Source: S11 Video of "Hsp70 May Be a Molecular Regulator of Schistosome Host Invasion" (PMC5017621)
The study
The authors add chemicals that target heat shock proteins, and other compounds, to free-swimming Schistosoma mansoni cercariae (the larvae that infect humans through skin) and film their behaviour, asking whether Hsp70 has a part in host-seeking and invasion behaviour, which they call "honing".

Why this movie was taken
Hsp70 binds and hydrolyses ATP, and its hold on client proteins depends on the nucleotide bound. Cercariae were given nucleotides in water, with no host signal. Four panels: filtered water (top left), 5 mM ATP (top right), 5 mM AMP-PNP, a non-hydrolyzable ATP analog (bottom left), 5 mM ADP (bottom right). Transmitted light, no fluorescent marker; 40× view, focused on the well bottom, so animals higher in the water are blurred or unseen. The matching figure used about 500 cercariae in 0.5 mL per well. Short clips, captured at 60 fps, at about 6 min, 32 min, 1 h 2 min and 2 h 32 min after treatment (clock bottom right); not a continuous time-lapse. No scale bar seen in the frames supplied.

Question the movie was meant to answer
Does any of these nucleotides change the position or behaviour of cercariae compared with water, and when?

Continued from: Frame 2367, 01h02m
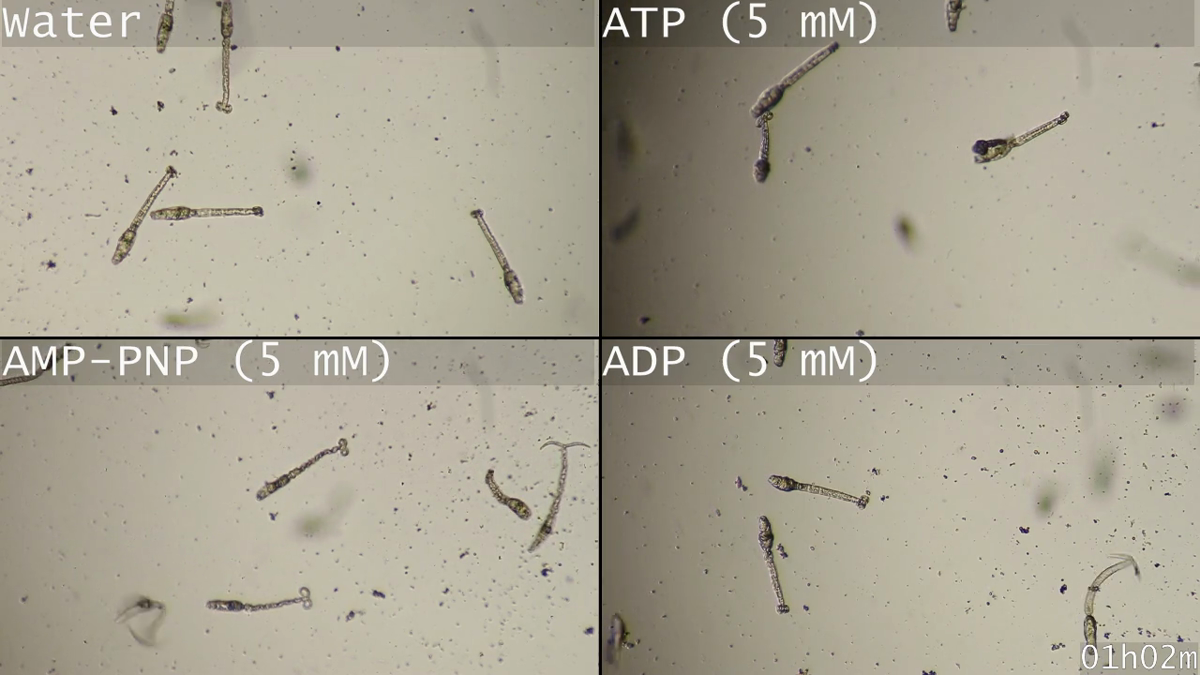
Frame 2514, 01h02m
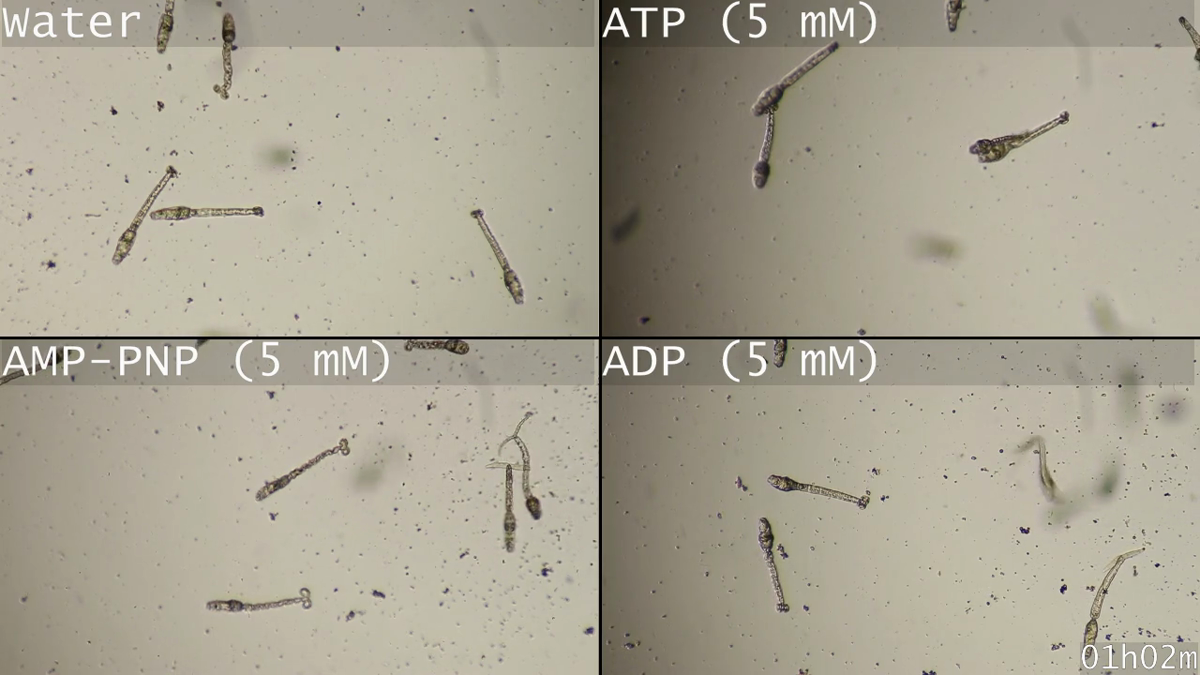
An ADP larva shows normal escape-type swimming: it enters near the bottom and crosses the area in roughly a second, its tail thrown into sharp V- and S-shaped bends with the fork leading and the body trailing. Tail-first propulsion therefore remains coordinated in ADP. One resting ADP neighbour shortens and re-extends in place, and late in the interval a water larva draws in and kinks its tail. As before, the cycle itself does not mark AMP-PNP, though it may run more often there.

AMP-PNP larvae now divide more clearly. In the active pair, the longer animal abruptly swings its whole body and tail from side to side while making little headway, as if its swimming stroke runs against a hold; the other coils, then re-extends. Bodies meet only in passing as they bend across each other. They finish almost parallel with bodies apart and one fork lying across the other's tail, so lasting adhesion is not supported. One swimmer leaves and another arrives, so release from the bottom is not blocked. The two central animals stay nearly still, keeping beaded tails and rolled forks unlike the straight water tails here. In ATP, the lower touching larva lengthens its tail without separating from its neighbour. No tail is visibly shed.

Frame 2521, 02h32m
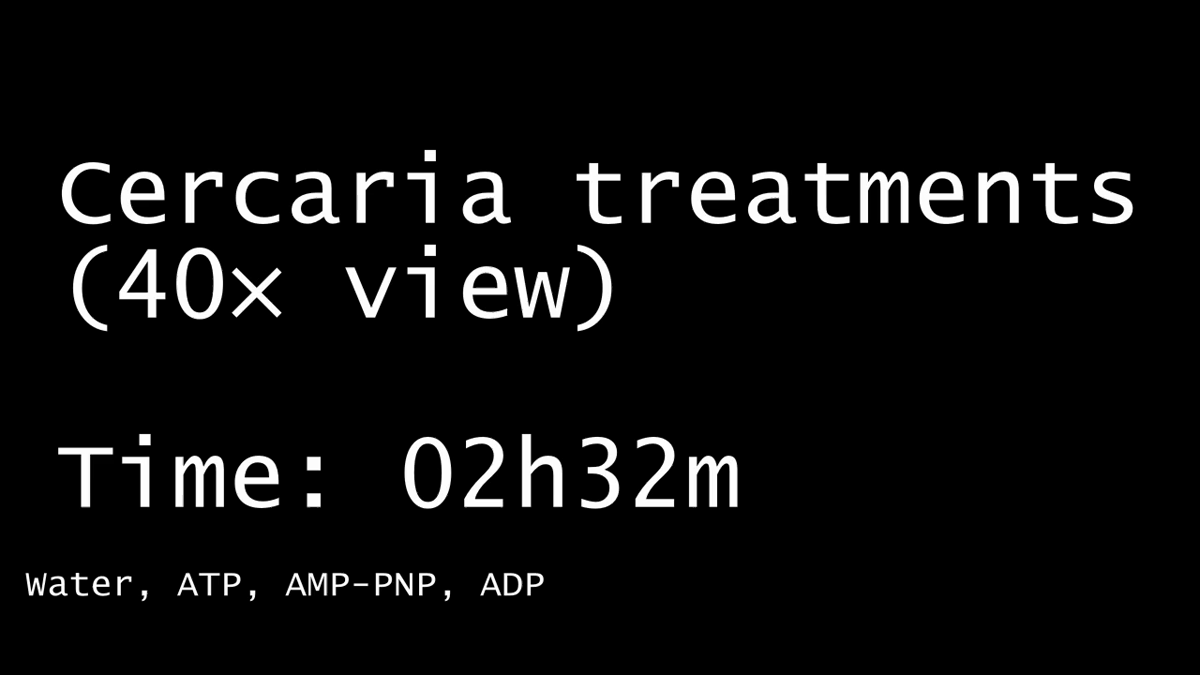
The larvae are out of view behind a title card, and the 90 minutes between 1 hour 2 minutes and 2 hours 32 minutes were not filmed. The last view showed larvae on the bottom in all four wells, blurred ones still higher up, and a tail on every animal seen whole. The active AMP-PNP pair ended with narrow, extended tails and bodies apart, while the two quiet AMP-PNP animals kept beaded tails and rolled forks.

This longest gap can test slow effects. If beaded tails and rolled forks reflect a contraction caused by AMP-PNP, that posture should spread there and stay rare in water; if it is one of the ordinary resting postures, it should turn up in other wells. A nucleotide effect should also leave fewer swimmers than in water, whereas a similar decline in water would suggest tiring or ordinary resting. Shed tails would be the first sign of invasion-type transformation.

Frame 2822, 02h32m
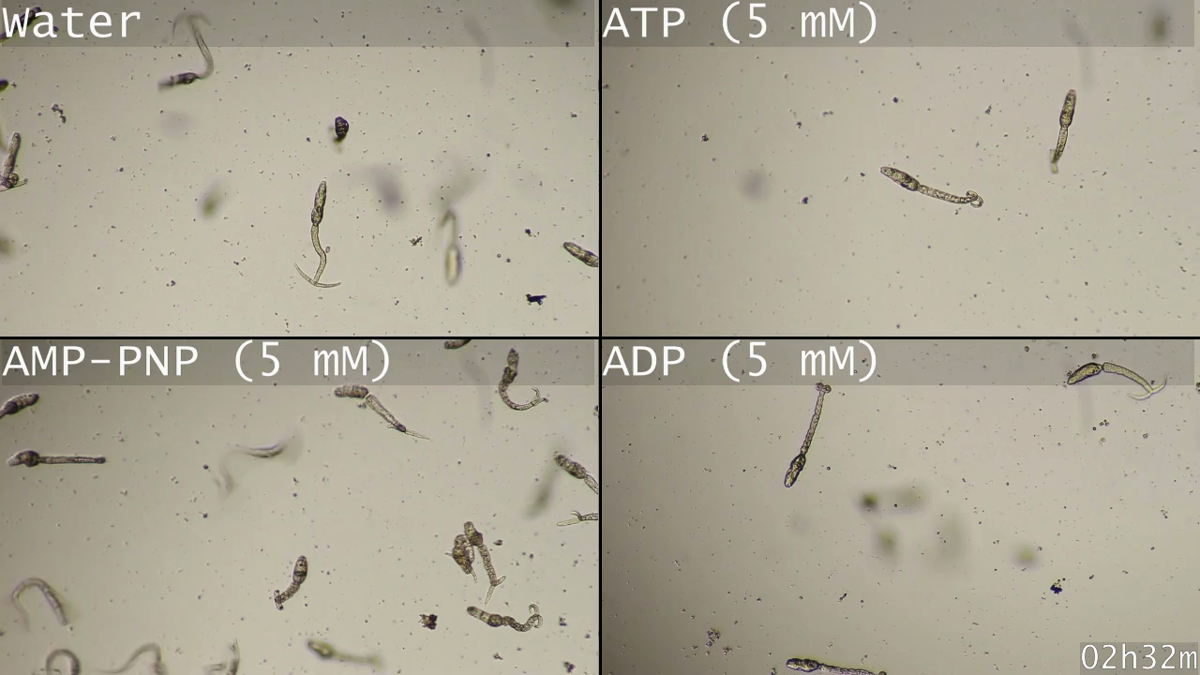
By 2 hours 32 minutes, AMP-PNP larvae have gathered on or near the bottom: about ten are sharp, with several slightly blurred, against two in ATP, three in ADP and roughly four or five in water. The larvae probably stay low longer in AMP-PNP, but chance crowding remains a strong alternative: in the paper's own water and solvent wells, filmed the same way (S1 Video), one field holds anywhere from two to about a dozen sharp larvae. ATP no longer matches AMP-PNP, which fits enzymes removing ATP while its analog persists. Living schistosomula and adult worms do cleave added ATP and ADP (PMC3970803), but nothing here measures breakdown in cercariae or involves Hsp70 directly.

Several AMP-PNP tails are beaded, shortened or hooked, but one ATP larva also has a beaded tail and rolled fork, and an ADP tail looks compact. Since water and solvent larvae in S1 Video also hold this posture, it cannot by itself mark a nucleotide effect. A central water larva keeps a smooth tail and wide fork. Curved, blurred AMP-PNP tails suggest swimming persists. Whole larvae retain tails, although one AMP-PNP larva is sharply bent at the body-tail joint; a compact, dark water object is ambiguous, perhaps a larva end-on.

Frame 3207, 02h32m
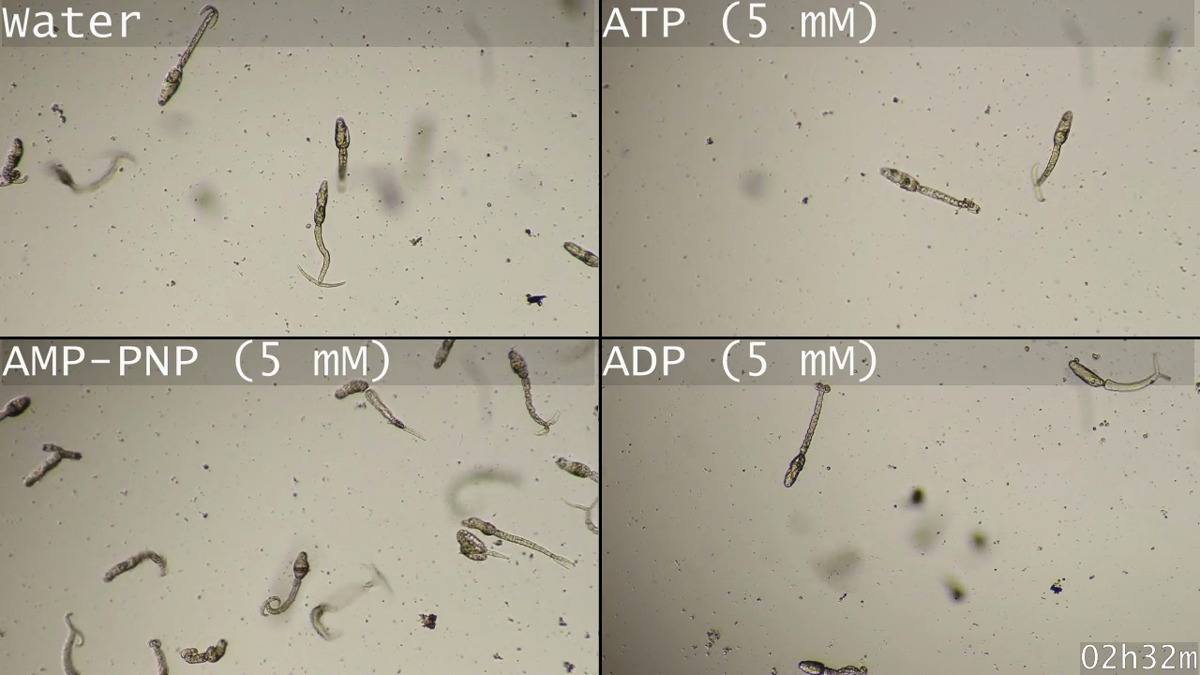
The AMP-PNP larvae remain crowded near the bottom but are highly active, with little net travel. The central animal runs three shorten-and-extend cycles about two seconds apart, its body staying in nearly the same place while its tail goes from beaded and short to long and smooth and back, then into a coil. A sucker probably anchors it, and its strong contraction recurs rather than lasting. Another larva uncurls and, lashing its tail, moves body-first about one body length along the bottom to lie beside it. That reverses normal tail-first swimming; S. mansoni does it in plain water too, where it has been linked to attaching to a surface (PMC2632657). To the right, one of a pair lashes its tail and swings round beside its folded neighbour. The sharply bent larva hinges only slightly at a pale gap between body and tail, so separation there is unresolved. Swimmers still pass through.

Water larvae are not still either. One comes down and settles, a swimmer crosses, and another touches a resting neighbour for a second or two before leaving tail-first. The ambiguous compact object proves to be a larva that tips down and shows its tail. One ATP larva curls and re-extends, an ADP larva flexes, and blurred ADP larvae hover. AMP-PNP larvae move about twice as much as water larvae for their area, though one field cannot establish cause or implicate Hsp70.

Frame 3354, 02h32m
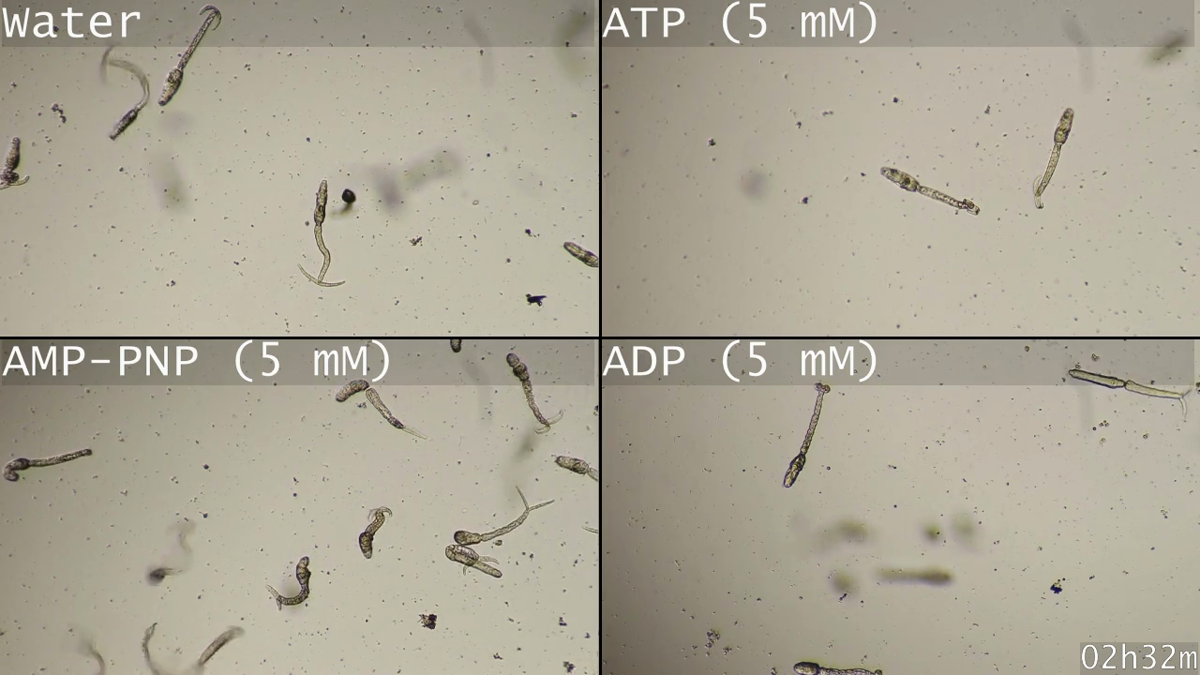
The AMP-PNP larva that had moved along the bottom now settles again. It beats beside the central animal, shifts a short way with its fork leading, then curls its tail and compacts its dark body, staying put for the rest of the interval. Because it was already low in this field, this is relocation, not recruitment from the water above. Tail beating gives way to strong contraction within about a second, which could reflect sucker attachment. The central animal stays mostly short. Toward the opposite side, a larva stretches, shortens, then lashes its tail into blurred loops while its body shifts only slightly, so take-off is not shown. AMP-PNP larvae thus keep starting to move without leaving, as if resting is repeatedly interrupted or a hold is kept, but swimmers still pass.

In the touching pair, one larva swings its tail to the other side and opens its fork while the bodies stay in contact, consistent with gripping or tangling. The sharply bent larva still barely moves, and separation at its tail base remains unresolved.

In water, a resting larva blurs and is probably the one then seen end-on, while the larva that left its neighbour goes on swimming tail-first. The ATP larvae stay quiet, and most ADP larvae still hover, one turning level nearer the bottom.

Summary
Schistosome cercariae live on stored glycogen, alternating tail-driven swimming with passive rest until host cues prompt attachment, gland emptying and tail loss. At 6 minutes, all four wells had a few larvae on the bottom and swimmers above. AMP-PNP larvae repeatedly shortened and re-extended in place, an ADP larva did so once, and another ADP larva swam off tail-first. By 32 minutes, larvae lay low in ATP and AMP-PNP but rarely in water or ADP. One AMP-PNP larva beat its tail against a neighbour without leaving. By 1 hour 2 minutes, larvae were on the bottom in every well, so that depth difference had not held. Water larvae mostly rested, while AMP-PNP larvae coiled, lashed and contracted. At 2 hours 32 minutes, AMP-PNP larvae were crowded near the bottom, contracting every couple of seconds, lashing and moving short distances; water larvae also landed and left. No clearly resolved larva shed its tail, although one sharply bent AMP-PNP animal was unclear. In the host lipid linoleic acid, filmed similarly (S2 Video), loose tails and tailless bodies are plain by 1 hour, so full invasion-type transformation was not seen here.

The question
The movie answers partly. AMP-PNP probably changes behaviour. The share of in-focus larval area that moves within a tenth of a second was highest in AMP-PNP in every clip: about 9% at 6 minutes, 46% at 32 minutes, 15% at 1 hour 2 minutes and 29% at 2 hours 32 minutes. ATP stayed near 1 to 4% and ADP near 3 to 5%. Water was 1% or less at 6 minutes and 1 hour 2 minutes and 13% at the end; its high value at 32 minutes comes from one hanging animal. Water and solvent wells in S1 Video gave about 2 to 10%. An effect may therefore begin early, but two animals at 6 minutes cannot date it. A change in position is less secure: about ten AMP-PNP larvae are sharp at 2 hours 32 minutes, against two in ATP, three in ADP and four or five in water, yet S1 control fields vary from two to about a dozen. ATP and ADP show no lasting difference from water. Each well is one small field, filmed briefly, without visible replicates, and nothing here shows that Hsp70 is the target.

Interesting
1. AMP-PNP larvae keep starting to move without leaving: bodies stay put while tails lash or shorten to about two-thirds and recover within seconds, and one moved body-first along the bottom. Tail beating with the body attached and body-first travel are known in S. mansoni on plain dishes (PMC2632657), so AMP-PNP may raise the rate of an ordinary programme or irritate muscle. I am confident of the cycles, less so of anchoring. ADP and water larvae also contract, and beaded tails occur in controls. Side-view filming, tracking and blinded scoring would test this.

2. ATP and AMP-PNP differ in activity from the start and in crowding late. Surface enzymes may degrade ATP while the analog persists, as living schistosomula cleave ATP and ADP (PMC3970803), or receptors may distinguish them. Confidence is low. Measure nucleotides in the well, replenish ATP, add ectonucleotidase or purinergic blockers, and control pH and free calcium and magnesium.

3. Larvae touch and sometimes stay together despite tail beating. This was most striking in AMP-PNP, but larvae also touched in ATP and in water, where one left after a second or two, and one AMP-PNP pair came apart. Sucker grip, sticky gland secretion or tangling could explain it. Contact is clear, adhesion only possible. Compare densities, label gland contents and image the suckers at higher magnification, with water controls.

